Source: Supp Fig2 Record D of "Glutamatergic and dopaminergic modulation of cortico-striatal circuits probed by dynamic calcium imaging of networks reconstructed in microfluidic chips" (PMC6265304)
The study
The authors grow embryonic (E14) mouse cortical and striatal neurons in separate chambers of a microfluidic chip. Asymmetric micro-channels let cortical axons reach the striatal neurons but not the reverse. They record calcium activity and test glutamatergic and dopaminergic drugs.

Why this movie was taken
The text cites recordings D and E for TCN201 (10 µM, antagonist of GluN2A-containing NMDA receptors), applied to the striatal chamber after cortical stimulation with bicuculline, 4-AP and nimodipine. Cultures are about 18-19 days in vitro, loaded with Fluo4-AM (brighter when calcium rises), and imaged in epifluorescence at 5X, one image per 500 ms. The display looks pseudocoloured, probably dark blue/purple for low and yellow/white for high signal. Not stated: which chamber is shown, whether this clip is before or during the drug, the playback timing, and the scale. Glia may also be present.

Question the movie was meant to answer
What is the pattern of calcium activity across the cells in this field, and does it change during the recording?

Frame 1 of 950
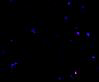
The cells here are mouse cortical or striatal neurons, possibly with some glia, grown for about 18-19 days in one chamber of a microfluidic chip; which chamber is not stated. Cortical axons reach the striatal side through one-way channels and release glutamate there. Striatal neurons are mostly GABAergic projection cells, known from other work to rest at hyperpolarized potentials, so they need converging excitation to fire. AMPA receptors supply the fast depolarization, which relieves the magnesium block of NMDA receptors; calcium then enters through these and voltage-gated channels, and Fluo4 brightens. Bicuculline and 4-AP push the cortex toward synchronous bursting by removing GABA-A inhibition and prolonging transmitter release. TCN201 asks how much of the striatal response depends on GluN2A-containing receptors.

At this moment the network looks largely quiet: most of the field is near the display floor, about a dozen scattered cells show weak Fluo4 signal, and only one, low in the field, is strongly bright. No population-wide burst is under way. A single frame cannot tell whether that cell is firing, is decaying from an earlier transient, or simply holds high calcium or dye, as an unhealthy cell might. Silent neurons with low resting calcium would be invisible here, so the dark areas are not necessarily empty.

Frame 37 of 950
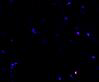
The network fires one clear shared burst in an otherwise quiet interval. About 9-10 s in (if each frame is one camera image), Fluo4 jumps within about 1 s in nearly every visible cell: most strongly in the inner cell of the right-hand pair, the brightest cell's small neighbour, the right-edge cell and the lower-left cluster, and also in the left-edge, bottom, topmost and, more weakly, centre-left and outer right-hand cells. The signal then decays to near its starting level over about 3-4 s. One upper-right cell hardly changes, and the gaps between cells stay at the display floor, which rules out a lamp fluctuation. Shared glutamatergic input driving spikes, with calcium entry and then extrusion, is the likeliest source, because scattered cells rise together.

The bottom and left-edge cells look very slightly brighter again at the end, too faint to call an event.

The brightest cell stays high throughout, so the decaying-transient reading is less likely. Sustained high calcium, heavy dye loading or frequent firing that the slow dye blurs together remain possible.

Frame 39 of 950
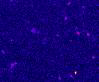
The cells show no clear burst over these two frames, even though signal rises across the whole field. A network burst should lift neuronal cell bodies most, because voltage-gated and NMDA-receptor calcium entry loads the soma as well as the neurites. Here the gaps between cells brighten almost evenly from one edge to the other, while the same cell bodies stay in place and most stand out less than before. A change in illumination, exposure or display scaling is therefore the likeliest cause. Synchronous calcium entry in a dense mat of neurites, blurred by epifluorescence, could also raise the background, but it would probably be patchy and followed by a decay over seconds.

One right-hand cell moves to a higher display level, which may be the added background rather than calcium. The brightest cell remains high. The burst about 9 s earlier did the opposite, lifting the cell bodies while the gaps stayed dark, so the two kinds of event are distinct.

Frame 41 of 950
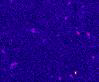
The cell bodies still show no burst while the whole field climbs further. The background between cells has now risen over several frames (about 2 s if each frame is one camera image), and most cells rise only by the same added amount: measured against their surroundings, the inner right-hand cell, centre-left cell, lower-left cluster, small neighbour and bottom cell barely change. The inner right-hand cell and small neighbour were among the strongest responders in the earlier burst, so their silence argues against a shared glutamatergic drive here. Only the outer right-hand cell gains a little more than the background, which could be a small response of its own or the added offset pushing it across a display step.

A gradual calcium rise in a thin neurite mat, without somatic firing, cannot be excluded, but it would be unusual for voltage-gated and NMDA-receptor entry to spare the cell bodies. Extra light, exposure or display scaling remains the likeliest cause. A decay over the next seconds, differing between cells, would favour calcium; a uniform loss would favour the optics.

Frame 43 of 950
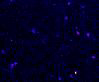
The network is still in its quiet state: the field-wide rise collapses within two frames (about 1 s if each frame is one camera image), and no burst appears in the cell bodies. Background between cells falls almost evenly, to just above the display floor. The right-hand pair, centre-left cell and lower-left cluster dim with it but stay visible in place, as expected if an added offset was removed.

This strengthens the non-calcium reading: an evenly lit field that vanishes this fast more likely reflects stray light, exposure or display scaling. Thin neurites do clear calcium faster than somata because of their high surface-to-volume ratio, but clearance would probably be patchier and follow somatic transients.

The right-edge cell and lower-left cluster stand out slightly more against their surroundings than before, so a small calcium rise there is possible. However, a small leftover offset would also lift dim cells above the display floor, and the inner right-hand cell, which rose strongly in the earlier burst, does not respond. The brightest cell remains high, consistent with sustained calcium or heavy dye loading.

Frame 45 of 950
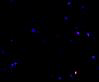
The cells remain in the quiet, unsynchronised state, with no sign of a burst or of recovery from one. The last of the added background between cells disappears almost everywhere within two frames, and the gaps are back at the display floor. Somatic calcium usually clears over a second or more, as pumps and exchangers work against buffering by the cell and by Fluo4 itself. A field-wide rise and loss with no somatic transient therefore fits an illumination, display or video-compression change better than neurites emptying together.

The right-hand pair, the upper-right cells and the centre-left cell keep their signal as the background goes, so they probably hold a steady resting calcium or dye level. The left-edge cell nearly disappears and the lower-left cluster dims. Either could be finishing a small transient, but losing the shared offset explains both. The brightest cell is still unchanged.

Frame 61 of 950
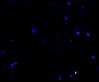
The network stays quiet for the whole interval, about 8 s if each frame is one camera image, and no cell shows the sharp rise and slower decay of a burst-driven transient. The right-hand pair, the upper-right cells and the centre-left cell hold nearly the same Fluo4 signal, as expected when calcium influx and extrusion balance near rest. The brightest cell also stays high without a visible dip, which makes sustained calcium or heavy dye loading more likely than separate bursts of firing.

The left-edge cell regains a faint signal about halfway through and keeps it, so it may have a small, slow calcium rise of its own, from sparse synaptic input or, if it is a glial cell, from internal stores. The outer cell of the right-hand pair looks slightly stronger only at the end, too briefly to call an event.

This silence could be a normal gap between bursts or reduced excitation under the drug; the interval cannot separate them.

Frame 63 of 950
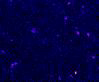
The network shows a second field-wide rise in signal, about 24 frames after the first (roughly 12 s if each frame is one camera image), but still no clear somatic burst. The gaps between cells brighten almost evenly within two frames. The right-hand pair and the centre-left cell gain little beyond the added background. The left-edge, small-neighbour and bottom cells and the lower-left cluster stand out slightly more, but a small offset lifts dim cells above the display floor and could account for that; the start of a shared calcium rise is the alternative.

Recurrence makes a one-off glitch less likely. Disinhibited cortical cultures are known to burst repeatedly at intervals of seconds to tens of seconds (PMC3795681), but the one real burst seen so far lifted the cell bodies while the gaps stayed dark, so such an even background is not how this network's calcium looks. A repeated illumination, exposure or display shift remains likelier, with chip handling as one guess. The brightest cell does not respond, as expected if its signal is already near the display ceiling.

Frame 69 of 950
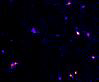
The network fires its second shared burst, larger than the one about 23 s earlier. By 1 s into the interval (if each frame is one camera image), Fluo4 has jumped in the inner cell of the right-hand pair, the topmost cell, the right-edge cell, the lower-left cluster, the centre-left cell, the bottom cell and the brightest cell's small neighbour. Such scattered cells rising together suggests shared glutamatergic input driving spikes and calcium entry through voltage-gated and NMDA channels.

Recruitment and timing are uneven. The right-edge cell and small neighbour climb further over the next 1 s, probably from continued firing, while the centre-left cell peaks early and declines. The outer right-hand, left-edge and far upper-right cells respond weakly; the middle upper-right cell does not clearly respond and may receive weaker input or be glia.

The added background, already present before the cells rose, then collapses while these somata stay bright, so an offset cannot explain their rise. Nor is the background likely to be neurite calcium: the earlier burst lifted the same somata with the gaps between cells still dark.

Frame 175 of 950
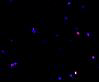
The network bursts repeatedly, eight times in this interval (at about 3, 8, 14, 26, 37, 41, 46 and 52 s if each frame is one camera image). Before this it had fired only twice in about 34 s, so it has moved into a far more active state. In each burst Fluo4 rises within 1-2 s and falls by half in about another 1 s. Spacing is mostly 4-6 s, with two longer gaps of 11-12 s. In disinhibited cortical cultures, synaptic depression is thought to end each network event and slower cellular adaptation to space them (PMC3795681), and a similar cycle is probable here.

The same cells join almost every time: the inner right-hand, topmost, far upper-right, right-edge, centre-left, small-neighbour, bottom and left-edge cells and the lower-left cluster, with the outer right-hand cell rising in most. Reuse of the same cells suggests stable shared glutamatergic input. One lower-left cell stays raised through the first few bursts, so its calcium piles up faster than it is cleared.

The middle upper-right cell does not follow, and the brightest cell is clipped at the display ceiling. Stronger cortical drive could explain the change of state, but nothing in the movie shows a drug being added.

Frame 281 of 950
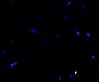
The network keeps firing shared bursts without a lull: eleven occur in this interval, most of them 3-6 s apart and the longest gap about 8 s (if each frame is one camera image). Each lifts the inner and outer right-hand, topmost, right-edge, centre-left, small-neighbour, bottom and left-edge cells and the upper lower-left cell together, and nearly every one includes the far upper-right cell. The left-edge and bottom cells, and the outer right-hand cell, are therefore full members of the network and not weak followers.

Some bursts come as close pairs, with the second starting before the first has fully decayed, which suggests that recovery of transmitter release and excitability can be quick, and that slower adaptation sets the longer gaps. Between bursts most cells return to a steady level, as calcium is pumped out or taken up.

The other lower-left cell stays raised between bursts and adds only small rises on top, so it probably clears calcium slowly or keeps firing. The interval happens to end between bursts, which is not a sign of suppression. If TCN201 is present, it has not abolished bursting.

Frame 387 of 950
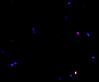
The network continues its shared bursting, ten times in this interval. Bursts come 3-8 s apart (if each frame is one camera image), with one longer pause of about 11 s near 18-29 s. After that pause the burst is not clearly larger than the others, so recovery during the gap did not obviously build a stronger response. The inner and outer right-hand, topmost, centre-left, small-neighbour and left-edge cells and the upper lower-left cell join every burst; the right-edge and bottom cells join nearly all. The far upper-right cell joins most. Stable membership fits fixed shared glutamatergic connections.

In the last 3 s the signal between bursts drops across the field, including in the middle upper-right cell, which has not been following bursts. A loss shared by active and inactive cells within a few frames is more likely dimmer light, focus or display change than calcium clearance or slow bleaching. The final burst, falling across this step, looks weak partly for that reason, so its size should not be read as suppression. The brightest cell is only slightly dimmer.

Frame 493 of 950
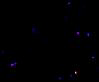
The network fires nine more shared bursts, so recurrent excitation persists with no sign of lasting suppression. They come 4-10 s apart (if each frame is one camera image), typically 5 s, as before. After the step down in overall signal, the same cells still rise together: both right-hand cells, the topmost, right-edge, centre-left, small-neighbour, left-edge and bottom cells and the lower-left cluster join all nine, and the far upper-right cell joins most. Each rise lasts about 1.6 s at half height, no longer than earlier. Unchanged timing and membership support the view that the step was optical and did not come from weaker network drive.

One lower-left cell behaves differently. It clears fully during the 8-10 s gaps early on, then in the second half stays high between bursts, so calcium enters faster than it is removed when bursts follow closely; local firing or slow clearance could both do this. The middle upper-right cell still does not clearly follow, and the brightest cell remains near the display ceiling.

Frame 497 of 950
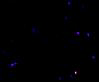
The network is between bursts over these four frames (about 2 s if each is one camera image), with no joint somatic rise. A burst peaked about 2 s before this interval, and most cells have already returned to their between-burst level. One lower-left cell is still well raised and loses a little Fluo4 signal, most of it in the first 1 s, as calcium is slowly pumped out or taken up. Its elevation follows the shared burst and so does not need separate local firing, although it clears more slowly than its partners.

The two fainter upper-right cells gain a little signal. This could be weak synaptic input or the start of a shared rise, but compression also redraws these dim areas, so it is not yet an event. The centre-left and bottom cells dip and recover within the noise. The right-hand pair holds nearly steady, and the brightest cell remains close to the display ceiling. So short an interval says nothing about a drug effect.

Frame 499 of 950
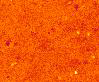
The cells probably did not cause this change: the whole field, including the gaps between cells, jumps from near the display floor to a high level within two frames (about 1 s if each is one camera image). A network burst would lift recruited somata most, yet the right-hand pair, right-edge cell and lower-left cluster stand only slightly above the new background, and the centre-left cell does not stand out. Small dark patches also appear where little Fluo4 signal was visible before, as if unlabelled cells or clumps were blocking or scattering light. Added light or a changed exposure or display scale is therefore likeliest; massive neurite calcium entry should be patchier.

Stray light might enter when the chip is handled to add a drug. If so, the earlier bursts would be baseline, and their persistence would say nothing about TCN201. This remains a guess, to be tested by comparing burst timing, size and recruitment once the background clears.

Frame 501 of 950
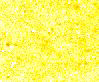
The neurons' activity cannot be read at this moment: the whole field goes almost to the display ceiling within one frame (about 0.5 s if each is one camera image) and stays there in the next. Even the brightest cell no longer stands out, because its surroundings have reached the same level. Only the lower-left cluster, the right-edge cell and perhaps the right-hand pair remain faintly brighter, so their bodies are still in place, but this says nothing about whether they fired.

The dark patches seen before persist at the left, upper right and centre. Structures that absorb or scatter light would cast such fixed shadows, which strengthens the stray-light reading. A massive glutamate-driven depolarization could flood cells with calcium, but it should fill somata more than gaps and usually spreads as a wave, and neither is seen. Chip handling for drug addition remains a guess. Whether the same cells resume bursting afterwards will be the useful test.

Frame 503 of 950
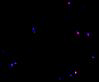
The neurons come out of the flash in place, and several are partly raised, so they were probably in the tail of a burst that the flash hid. The field falls from near the display ceiling to the floor within two frames (about 1 s if each frame is one camera image). Cells flooded with calcium by a massive depolarization would need many seconds to clear it, and Fluo4 would stay strongly raised in their somata, so the whole-field brightening was almost certainly not calcium.

The centre-left cell now stands at about twice its level just before the flash, and the topmost, small-neighbour and outer right-hand cells are also higher, while the inner right-hand, left-edge and right-edge cells are little changed. That uneven pattern fits a shared burst already decaying. It is unlikely to be leftover light, because the gaps and the middle upper-right cell are dark.

The dark patch at the left has no Fluo4-bright counterpart now, as expected for something that blocks or scatters light. Drug addition at this moment remains a guess; the timing and shape of the next bursts must test it.

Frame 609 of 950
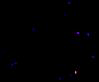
The same network resumes shared bursting after the flash, so its cells and connections came through intact. The cells raised at the end of the flash fall to low levels within about 3 s (if each frame is one camera image), then stay quiet until about 12 s. Seven bursts follow, at about 12, 16, 24, 31, 35, 43 and 50 s, each lifting both right-hand cells, the topmost, centre-left, small-neighbour, right-edge, left-edge and bottom cells and the lower-left cluster.

Two things differ from before the flash. Bursts are typically 7 s apart instead of 5 s, and each rise lasts about 2.1 s at half height instead of 1.6-1.8 s. Longer firing in each burst, or slower calcium clearance, could broaden the transient, and a longer burst would leave deeper synaptic depression and adaptation, lengthening the next gap. The lower-left cell that used to stay raised now clears between bursts.

If TCN201 was added at the flash, it has not abolished bursting. AMPA receptors and slower GluN2B-containing receptors could sustain it, but the movie does not show when the drug was given. The middle upper-right cell is now nearly invisible, so light or focus also changed.

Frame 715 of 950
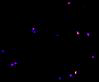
The network bursts regularly, eight times in this interval, and the last frame falls on a burst. The bursts come at about 4, 7, 14, 25, 33, 41, 47 and 53 s (if each frame is one camera image), usually 6-8 s apart with one gap of 11 s. Every burst lifts both right-hand cells, the topmost, centre-left, small-neighbour, right-edge, left-edge and bottom cells and the lower-left cluster. The last is not the strongest: the centre-left cell peaks highest about 14 s in. Burst size otherwise varies little, which suggests an almost all-or-none network event in which recurrent excitation recruits nearly the same cells once threshold is crossed.

A body just below the centre-left cell rises with each burst, and a faint central cell with most, so some dark areas do hold quiet neurons, or glia responding to network activity.

The transients stay broad, about 2.3 s at half height, so the slower shape seen since the flash persists. If TCN201 entered then, it has not stopped recruitment. Its block of GluN2A-containing receptors weakens as glycine rises (PMC3384000), and AMPA drive could also suffice.

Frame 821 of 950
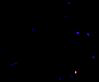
The network keeps up the same regular bursting, seven times in this interval, at about 5, 9, 17, 26, 35, 41 and 47 s (if each frame is one camera image), with gaps of 4-9 s. All the regular members join every burst: both right-hand cells, the topmost, right-edge, centre-left, small-neighbour, left-edge and bottom cells and the lower-left cluster. What might look like one long active period early on is two bursts 4 s apart, the second arriving before calcium from the first has cleared. The body below the centre-left cell rises with the upper one each time.

Transients last about 2.3 s at half height, still longer than before the flash. Between bursts the lower-left cluster and small neighbour drop almost out of sight, so calcium is cleared to rest each time.

The interval ends about 6 s after the last burst, with the cells dim. That is within the range of ordinary gaps and need not mean suppression. Synaptic depression and afterhyperpolarization would be enough to produce it. The brightest cell remains high.

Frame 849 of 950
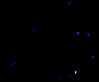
The network ends its gap with another shared burst, so the dim cells before it were recovering and not blocked. Cells stay dim for about 6 s (if each frame is one camera image). Then, within 1 s, Fluo4 rises together in the topmost cell, the right-hand pair, the centre-left group, the lower-left cluster, the small neighbour, the right-edge cell and the bottom cell, with the left-edge cell following about 1 s later. This fits shared glutamatergic input driving spikes and calcium entry.

This burst has two parts. The centre-left group falls by more than half within 2 s and then rises again with the lower-left cluster, topmost, left-edge and bottom cells, about 3-4 s after the onset. Renewed firing, probably carried by slow synaptic currents before depression sets in, explains the plateau better than slow clearance alone. Once it ends, most cells fall close to rest in about 3 s; the topmost cell is still clearly above its starting level.

The burst follows the last one by about 13 s, one of the longer gaps. Recruitment remains broad, so any GluN2A block present has not prevented it. The brightest cell drifts slowly upward and does not follow the decay.

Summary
Neurons in this field behave as a tightly coupled network that fires shared, nearly all-or-none bursts. Glutamatergic input probably drives spikes, and calcium enters through voltage-gated and NMDA channels. Synaptic depression and slower adaptation probably end and space the bursts, as in disinhibited cortical cultures (PMC3795681), while calcium extrusion lowers Fluo4 signal. These mechanisms come from other work; the movie shows only calcium signal.

If each frame is one camera image, the cells are mostly quiet at first, with a single burst at about 10 s. A burst at about 33 s opens a far more active state: about 39 bursts in the next 217 s, typically 5 s apart. At about 249-251 s the whole field saturates (frame 501) and clears within two frames, which is stray light or a display change and not calcium. Weaker field-wide brightenings at about 19-22 s and 31-34 s are probably of the same kind. The same cells then fire about 30 more bursts up to 468 s, typically 7 s apart. Related cortico-striatal chips stimulated with the same drugs oscillate at about 0.23 Hz (PMC6072786), close to the 0.13-0.18 Hz here.

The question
The pattern is clear: the same dozen or so cells rise together within 1-2 s and fall by half in about another 1-2 s. It changes during the recording, twice. First, bursting becomes frequent near frame 65, although only one burst in the opening 31 s makes the earlier rate uncertain. Second, after the frame 499-503 flash the spacing lengthens (median 10 to 14 frames) and each transient broadens (about 3.5 to 4.6 frames at half height, 1.8 to 2.3 s). The broadening is consistent across bursts; the spacing change is weaker. It is not explained by the general dimming, because bursts between frames 387 and 493 were already dim but still brief. Recording E, from the same field, shows the broader transients throughout and a similar 6-7 s spacing. Bursting is never suppressed for long. The cause cannot be assigned to TCN201, because chamber and drug timing are not stated; drug addition at the flash is only a guess.

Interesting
1. Recruitment is almost complete. Both right-hand cells, the topmost, right-edge, centre-left, left-edge and bottom cells and the lower-left cluster join nearly every burst, while the middle upper-right cell does not clearly follow. Strong recurrent excitation or one dominant shared input could both do this. I am sure of the pattern, not its cause. Recording both chambers at once, with cortical axons cut or silenced, would separate them.

2. Transients broaden and gaps lengthen together after the flash. Longer bursts may leave deeper depression and adaptation; a shift toward slower GluN2B-mediated current after GluN2A block is a more speculative reading, and slower clearance is a third. Confidence is high for the broadening, low for the mechanism. A marked drug time, vehicle control and patch recordings would decide.

3. One lower-left cell stays raised between bursts for much of the first half and clears fully after the flash. Its calcium probably accumulates when bursts come quickly, but extra firing of its own or glial calcium are possible. Confidence is moderate. Paired electrical recording and staining would test this.

Signal between bursts also falls over the movie, but partly in abrupt steps (near frames 383-391 and across the flash) that include the cell that does not follow bursts. Light, focus or display changes are therefore likelier than gradual bleaching or a drop in resting calcium alone.

